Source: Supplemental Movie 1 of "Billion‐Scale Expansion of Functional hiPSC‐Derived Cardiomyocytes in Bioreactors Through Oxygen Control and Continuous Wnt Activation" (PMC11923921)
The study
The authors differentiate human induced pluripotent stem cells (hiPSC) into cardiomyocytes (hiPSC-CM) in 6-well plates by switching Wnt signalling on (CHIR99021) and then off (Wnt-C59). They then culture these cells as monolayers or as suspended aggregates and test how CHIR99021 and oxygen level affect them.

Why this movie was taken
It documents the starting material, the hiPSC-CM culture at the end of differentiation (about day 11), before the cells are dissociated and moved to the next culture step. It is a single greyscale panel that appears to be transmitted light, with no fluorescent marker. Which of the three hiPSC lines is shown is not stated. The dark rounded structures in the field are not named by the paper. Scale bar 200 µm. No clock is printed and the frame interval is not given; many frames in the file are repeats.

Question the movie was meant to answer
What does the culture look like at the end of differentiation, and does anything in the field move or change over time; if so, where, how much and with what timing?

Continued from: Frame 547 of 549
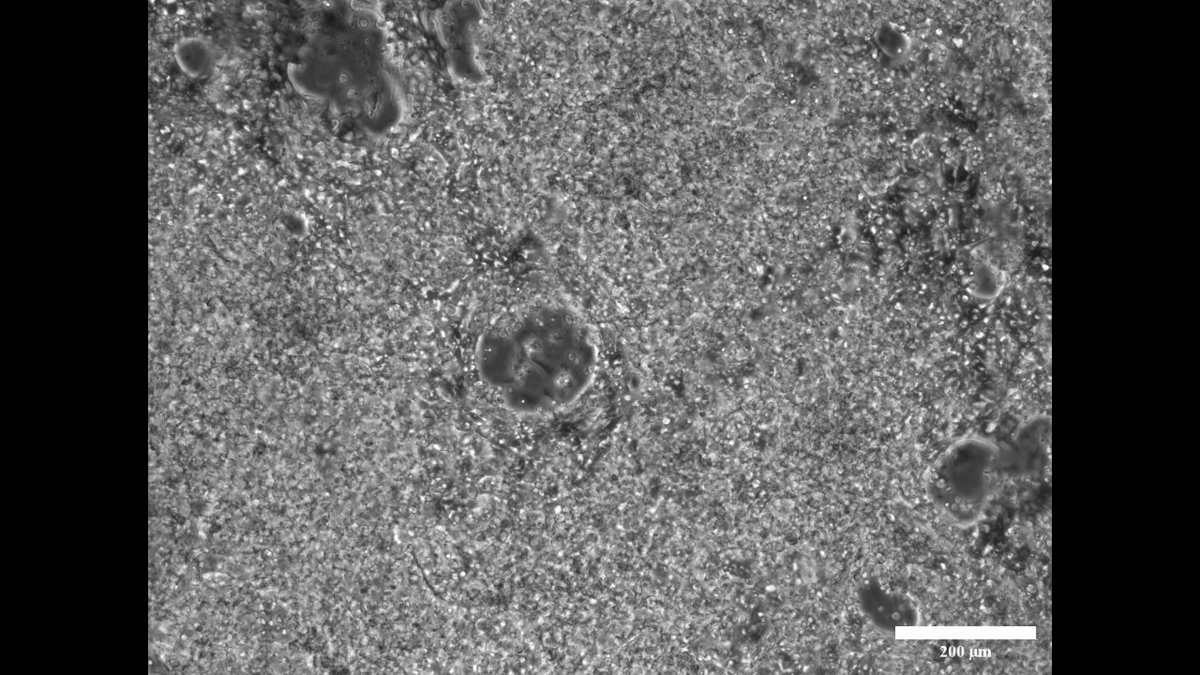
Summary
Around day 11, the hiPSC-derived cardiomyocyte culture forms a dense, mechanically connected layer that beats spontaneously and regularly. In such cultures generally, pacemaking cells trigger calcium release, sarcomeres shorten, and gap junctions pass the impulse on; none of these steps is visible here. Recording opens during recoil from one beat (frames 1-7); the next contraction starts at the lower right at frame 10 and has reached the left by frame 14. The cycle repeats every 15.7-15.9 file frames, about 34 times.

Tissue moves up to about 12 µm, and cells left of the central structure also change height. The images change only every four or five file frames, about 3.7 views per beat, but successive beats are caught at different phases and can be overlaid. This shows a fast stroke rightward or down and rightward, taking about a sixth of a beat and smearing the cells, then a recoil lasting about two fifths. The direction of time assumes more than two images per beat. The layer shows no detachment, new gap or visible cell loss, so adhesion and coupling held throughout.

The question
The movie answers partly. It clearly shows a confluent, granular sheet interrupted by dark, smooth structures (frame 1), and that the sheet moves rhythmically. Movement is largest toward the left and right sides and the lower right, often 8-12 µm, and smaller around the central structure. The stroke starts at the lower right and reaches the upper left about a quarter of a beat later, across about 1.2 mm (frames 7-15, 97-109, 363-379, 533-547). The kymograph shows the rhythm continuing from start to end, and frames 15 and 473 catch nearly the same phase with landmarks matching to about 2 µm. It does not give beats per minute, because the frame interval is unknown, nor cardiomyocyte purity, force or the identity of the dark structures.

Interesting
1. The lower right leads and the upper left follows. I am confident of the order, less so of its cause. Older, paced hiPSC-cardiomyocyte sheets conduct at about 0.2 m/s (PMC7511828), which would cross this field in about 6 ms, far less than a quarter of any plausible beat. Slower conduction in this young sheet, or late passive dragging, may therefore contribute. The upper-right tissue stretches by about 3% as it shifts, so some pull probably comes from myocytes outside the field. In those sheets contraction also began at multiple sites despite one-way electrical spread, so motion cannot locate a pacemaker. Fast calcium or voltage imaging, with and without a gap-junction blocker, would separate these.

2. The rims of the dark structures move with the sheet, and the central one narrows slightly (frames 11-15), but some bodies inside the upper-left and lower-right ones stay within about 1 µm. They may be gaps in the sheet exposing dish-attached cells, which resemble the smooth, bright-rimmed spaces in the companion static-culture movie; blisters or non-myocyte tissue remain possible. Rounded bodies that drift across them one way, one by about 38 µm between frames 207 and 541, are probably loose cells or debris in the medium. Confocal stacks with troponin T, epithelial and stromal markers would identify the structures.

3. A brief bright streak in the kymograph recurs mostly every 47 file frames, or three beats. Eleven distinct images span almost exactly three beats, and the streak appears only in images caught during the fast stroke on the left, so this is sparse sampling and not beat-to-beat alternation. My confidence is high; recording at a higher frame rate with a known interval would confirm it.

